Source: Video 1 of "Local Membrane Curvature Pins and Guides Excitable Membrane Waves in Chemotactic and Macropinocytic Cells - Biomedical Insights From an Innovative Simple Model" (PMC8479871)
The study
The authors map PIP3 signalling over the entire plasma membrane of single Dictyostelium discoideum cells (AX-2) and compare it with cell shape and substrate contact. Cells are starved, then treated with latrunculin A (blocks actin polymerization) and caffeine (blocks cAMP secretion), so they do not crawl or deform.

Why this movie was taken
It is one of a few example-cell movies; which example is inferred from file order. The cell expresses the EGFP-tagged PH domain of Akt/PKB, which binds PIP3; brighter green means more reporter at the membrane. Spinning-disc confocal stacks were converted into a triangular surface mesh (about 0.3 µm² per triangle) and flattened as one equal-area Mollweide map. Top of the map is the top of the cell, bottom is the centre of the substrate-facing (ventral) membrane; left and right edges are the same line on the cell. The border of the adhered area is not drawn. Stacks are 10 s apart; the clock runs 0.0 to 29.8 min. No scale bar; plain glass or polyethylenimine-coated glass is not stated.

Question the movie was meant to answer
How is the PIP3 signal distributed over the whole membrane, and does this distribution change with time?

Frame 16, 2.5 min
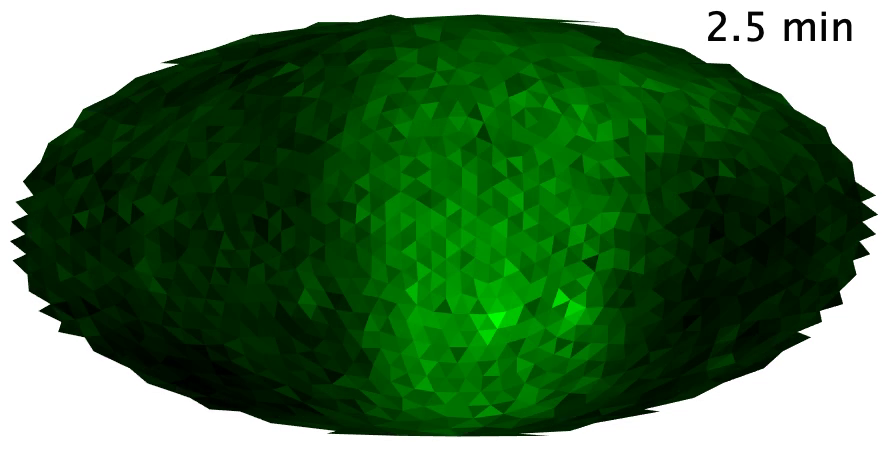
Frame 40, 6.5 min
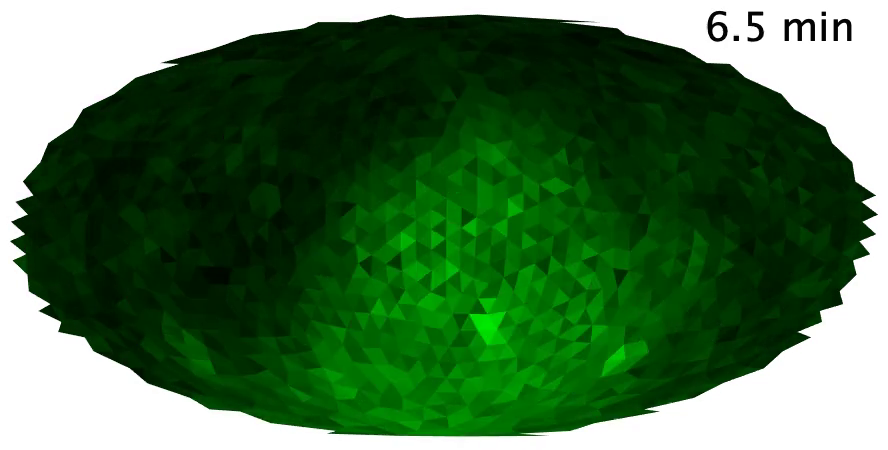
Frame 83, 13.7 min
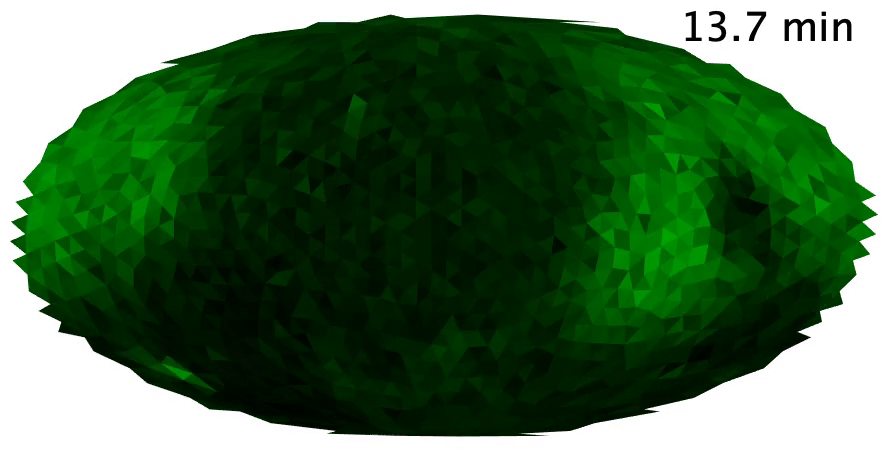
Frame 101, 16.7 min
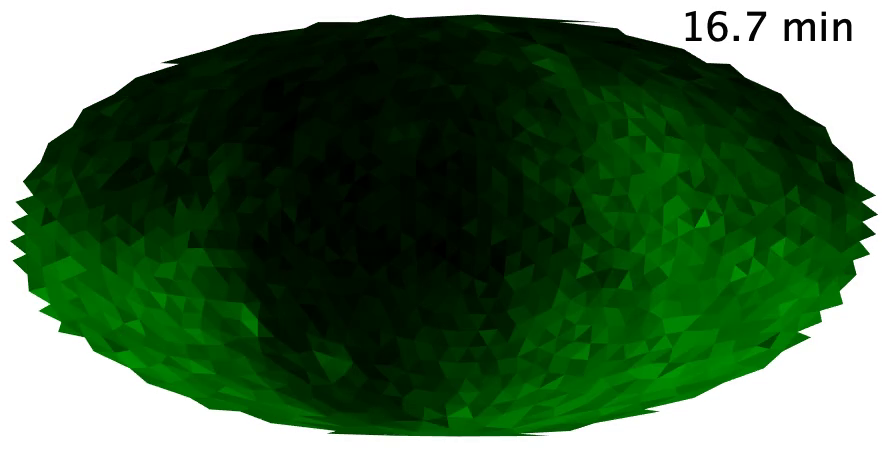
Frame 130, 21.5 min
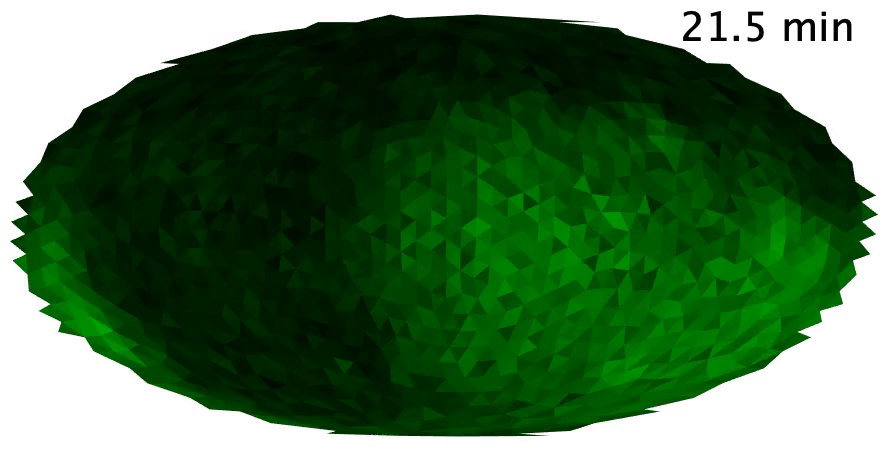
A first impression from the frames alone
Rested membrane misses a beat and does not fire on its own. Seen: the first flank is PIP3-rich at 11.0 min, then stays low while the wave occupies the ventral membrane (11.8 min), neighbouring flank (12.7 min), cell top (13.5 min) and seam side (14.3 min). The domain only re-enters it around 15.3 to 15.8 min. Its rest is therefore more than 4 min, nearly twice the usual revisit time, yet no independent domain is visible there in the sheets or reported in the notes. Inference: this membrane needs the arriving front to ignite, or is held off by cell-wide competition for Ras, PI3-kinase or another limited component while a domain exists elsewhere. A set of independent local oscillators with a 2 to 3 min period would have fired. This could explain why the cell usually keeps one dominant domain.

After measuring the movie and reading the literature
Skipped beat falls where the wave turns round
One side of this cell waits about four minutes instead of two and a half for its next PIP3 pulse, once in the movie, while the travelling wave reverses direction, a reversal the authors already plot; why the rested side stayed quiet is untested.

The decisive test, blocking PI3-kinase to remove the existing domain and asking whether rested membrane fires, cannot be run on these movies. The cause of the quiet state is therefore untested.

A starved, actin-inhibited Dictyostelium cell carries one large travelling PIP3 patch. One flank, at map centre, waits 4.3 min between peaks (frames 68 to 94), once in nine intervals that otherwise last 1.8 to 3.3 min. Low time is 3.7 min, less than the reader says, and a partial rise at frames 78 to 81 interrupts it. Nothing independent appears there: in all 8 frames between 72 and 92 with signal within 40° of centre, that signal belongs to the main domain. A spot of 0.4 of the signal range would have been detected, 0.3 would not.

The gap coincides with the one reversal of the wave in this cell. Its length changes with longitude, from 1.7 min at the seam to 5.0 min just right of centre, and the returning front arrives in order from the left, frame 87 at longitude -120 to frame 94 at +30. This is what a turning wave gives. However, two results limit that account. Most long gaps elsewhere in the movie, 197 of 314, do not span this moment. And for frames 83 to 89 a bright domain sat beside the rested flank on the right without entering it, bar a one-frame bulge; 7 of 39 bordering samples lit up, against about half at comparable rests. That edge may have been a wave back, the flank may have been refractory after its partial rise, or inhibition may have helped. I cannot separate these.

As a rule, 'rested membrane does not fire on its own' fails in one of three movies. Movie 2 shows 2 to 4 persistent detached births depending on threshold, including frames 33 to 34 from nearly dark membrane and frame 38 about 90° from a live domain; Movie 1 has none, Movie 3 at most one. Rests of 3 to 4 min are common in Movie 3. These are three cells; nothing wider is claimed.

The source paper plots the reversal in Figure 5C and D and places it between the 10th and 15th minute; that this is the same cell is inferred. Its Discussion already proposes lateral inhibition. A later simulation addresses when secondary domains can form behind a wave. What is left is a rest time and a stalled edge, each seen once in one cell. I score it low.

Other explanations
1. Lateral inhibition or competition also holds the flank off (about 40%, can coexist with reversal). For: stalled edge, 7 of 39; only one domain in 165 to 172 of 180 frames. Against: one circulating wave gives that count trivially; Movie 2 starts a domain at frame 38, 88 to 90° from a live one, at two thresholds. Untested: needs acute PI3-kinase inhibition.
2. Rested membrane is excitable but needs an arriving front (about 40% in this cell). For: all re-entry is connected. Against: the domain bordering it for 7 frames did not ignite it; Movie 2 ignites de novo, so not a general rule.
3. Flank refractory again after the partial rise at 80 to 81 (about 35%). For: timing; a review gives about 60 s refractory. Against: the rise reached only about 0.2 to 0.4 of range.
4. Independent local oscillators with a 2 to 3 min period (under 5%): ordered re-entry argues against.
5. Weak ignition below about 0.3 to 0.4 of range, or shorter than 10 s, missed (about 10%).
6. Projection or display artefact (under 3%).

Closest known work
Nearest: PMC8479871 (source, opened): same reversal and time window, and lateral inhibition already proposed. Left as new: only the rest measurement for one gap and the edge that stalled beside rested membrane in one cell.
PMC11079865 (passages opened): simulation with shared cytosolic PTEN; secondary waves form between front and inhibitory tail if the cell is large enough. Same question, no such gap measured.
PMC10933043 (part opened, review): excitability varies between cells; caffeine gives continuous travelling waves in about 80% of cells. Fits the Movie 1 and 2 difference.
PMC6432713 (passages opened): Ras excitability drives these waves under latrunculin and caffeine; I found no rest analysis in the passages read.
Hörning and Shibata 2019, Taniguchi 2013, Gerisch 2012: not opened, known only as cited.

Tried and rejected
Distance of re-entry from the nearest bright sample against rest: edges jump about 15° per frame, so it does not measure spontaneous firing. Looser births in Movie 1 at frames 34 and 109 fail the persistence test. Chance that a bordering sample lights up does not simply rise with rest: Movie 1 0.21, 0.49, 0.54, 0.50, 0.31, 0.41, 0.19 over successive 4-frame rest bins; Movie 3 peaks at 16 to 19 frames (0.48) and also falls; late bins are biased toward edges of rarely visited areas. Counting domains as evidence for competition: rejected. Searches for the cited inhibition papers did not return them.

